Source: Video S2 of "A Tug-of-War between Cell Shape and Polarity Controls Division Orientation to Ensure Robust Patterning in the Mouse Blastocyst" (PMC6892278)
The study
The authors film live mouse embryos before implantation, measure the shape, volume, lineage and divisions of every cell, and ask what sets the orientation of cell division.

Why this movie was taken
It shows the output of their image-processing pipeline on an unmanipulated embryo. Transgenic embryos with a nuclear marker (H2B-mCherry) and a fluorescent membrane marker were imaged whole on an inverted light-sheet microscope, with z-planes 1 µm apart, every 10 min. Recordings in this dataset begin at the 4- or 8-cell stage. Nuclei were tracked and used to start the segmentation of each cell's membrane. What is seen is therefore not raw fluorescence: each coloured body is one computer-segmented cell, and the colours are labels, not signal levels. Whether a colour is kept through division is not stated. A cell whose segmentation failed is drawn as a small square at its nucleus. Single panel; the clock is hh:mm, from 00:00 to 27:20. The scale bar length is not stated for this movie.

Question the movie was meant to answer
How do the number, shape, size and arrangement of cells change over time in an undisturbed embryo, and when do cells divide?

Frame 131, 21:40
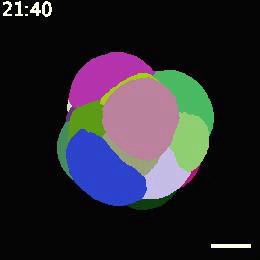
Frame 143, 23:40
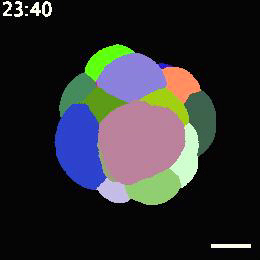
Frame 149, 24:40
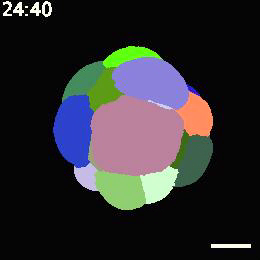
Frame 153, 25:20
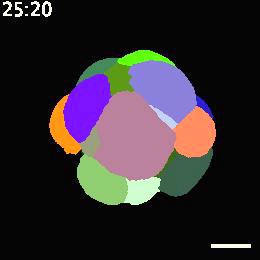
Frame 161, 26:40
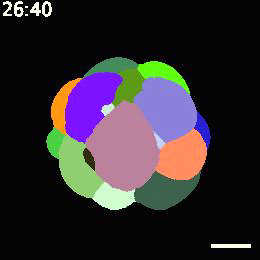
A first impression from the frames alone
A daughter of the first second-round division seems to stay hidden under a neighbour for about four hours: an inner-cell candidate the notes missed. Seen: at 21:00 one outer cell is replaced by two new labels. One daughter stays on the surface. The other shows only because the overlying front cell is reduced to its nuclear marker. It is absent from this view while that front cell is segmented (21:40-24:40). At 24:50 the front cell drops out again, and what looks like the same label reappears in the same relative place, next to its presumed sister. It is covered again once the front cell's daughters are drawn, and it is not visible at 27:20. Inference: the segmentation failures act as windows onto a sizeable cell that has lain under the outer layer since birth. It may be a better inner-cell candidate than the shrinking slivers, and it would come from a 16-to-32 division, not from gradual covering. Known: inner cells can arise by either route. The far side is not visible, so free surface there cannot be excluded.

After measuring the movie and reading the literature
Hidden mouse embryo cell is probably outer layer
One daughter cell in a mouse embryo is seen in only 2 of 39 frames because a neighbour covers it in this view, but a lineage tree in the paper whose division times appear to match this embryo marks both daughters of that division as outer cells.

When the mouse embryo goes from 16 to 32 cells, an outer cell can give two outer daughters or leave one inside. The first reader saw one daughter of the first such division only when the cell in front of it failed to segment, and proposed that it was born inside. The test that would decide this, its contact-free area in 3D, cannot be run on a one-sided rendering.

The observation holds for this one cell. The steel-blue label has a body in 2 of the 39 frames since birth, 21:00 and 24:50, and its colour is used for no other cell. It appears in the frame in which the cyan outer cell is replaced by a pair. After registration it lies almost wholly beneath the front cell, and about 8-9 pixels inside the embryo outline, which true edge cells reach. A segmentation leak is unlikely: the label fills a fifth to a third of the missing cell's footprint, and earlier failures show only a known outer cell. One warning remains: the failed cell's nucleus sits near the label's centre both times.

Being hidden from one side is not being inside. The embryo turns mostly in the image plane, so the far side is never shown. Ten minutes before dividing, the mother still reached the embryo edge just outside the place where this daughter then lies, and the sisters lie more along the surface than across it in projection.

The paper tips the balance. Figure 2B is a lineage tree with final cells coloured outside or inside. Twelve divisions of the movie fit its branch times with one offset and an rms error of 8 minutes, and sister pairs fall on the right branches. Seven other labels were left out and fit less well, by up to half an hour and, for one, about 2.5 hours, perhaps because some turned out of view. I chose the pairings, computed no chance level, and the paper does not name the tree's embryo, so identity is an inference. If it holds, the first 16-32 division, mapped to 21.01 h, gave two outside cells; so did the second, so swapping them changes nothing. One of 16 pairs in the tree is mixed.

My reading is an outer-lineage daughter hidden by camera angle, about 80% likely. The visible cover counts against ample free surface, and full burial for a time is untested. Earlier 3D work already describes barely exposed daughters that become trophectoderm, and second-wave inner cells are long known. Nothing new is left beyond one occluded cell; the inner-cell candidate should be dropped unless the authors' 3D data show otherwise.

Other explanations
1. Born inside by an asymmetric 16-32 division and staying inside (first reader). For: covered on every visible side in 2 of 2 windows. Against: the matched Fig 2B branch is outside-outside; in that tree 1 of the 9 pairs with any outside daughter is mixed; edge sliver and tangential projected axis. About 10%.
2. Buried or nearly so for some time, yet ending as TE. For: the cover; PMC4034423 reports daughters with exposure as low as 0.1 in TE lineages and exposure that changes with time. Against: nothing measured here. This is a sub-case of the best explanation; the movie cannot separate it.
3. Segmentation leak or wrong label caused by the failed front cell. For: seen only in failure frames (2 of 2), and the front cell's nuclear square sits only 2.8 and 3.2 px from the steel centroid. Against: steel fills about 18-19% (694 of 3,643-3,834 px) and 32% (579 of 1,809 px) of the missing cell's footprint, has clean contacts with intact neighbours, and failures at 13:20-13:50 show no such label. About 5%.
4. Daughter of an already inner cell dividing at the same time. Against: two new labels appear side by side where cyan was; the matched tree has no inner pair at this time. About 5%.

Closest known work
PMC6892278 (source, opened): tree that probably includes this cell, with both daughters outside. Differs: no comment on the cover.
PMC4034423 (nearest, opened by passages): segmented embryos from 8 to 32 cells with surface exposure and fate. Even the most asymmetric divisions do not give fully embedded cells at birth; 16-32 divisions are biased to symmetric; daughters with exposure as low as 0.1 became TE when the mother's exposure exceeded 0.6. Same process; it measured exposure, which this movie cannot.
PMC3843820 (opened by passages): second-wave (16-32) divisions supply roughly half of a typical early inner cell mass, so even an inner daughter would be a known kind.
Left as new: nothing beyond one occluded cell in one movie.

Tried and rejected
Triangulating the cell from its two views put its visible face at about 0.87 embryo radius, with depth poorly fixed; not used as proof. Following its outward direction to 27:20 landed on blue, then violet or orange, never steel, which favours cover at least on the camera side; directions further behind stayed out of view. Daughter volume cannot be measured from a surface rendering. One script failed on syntax.

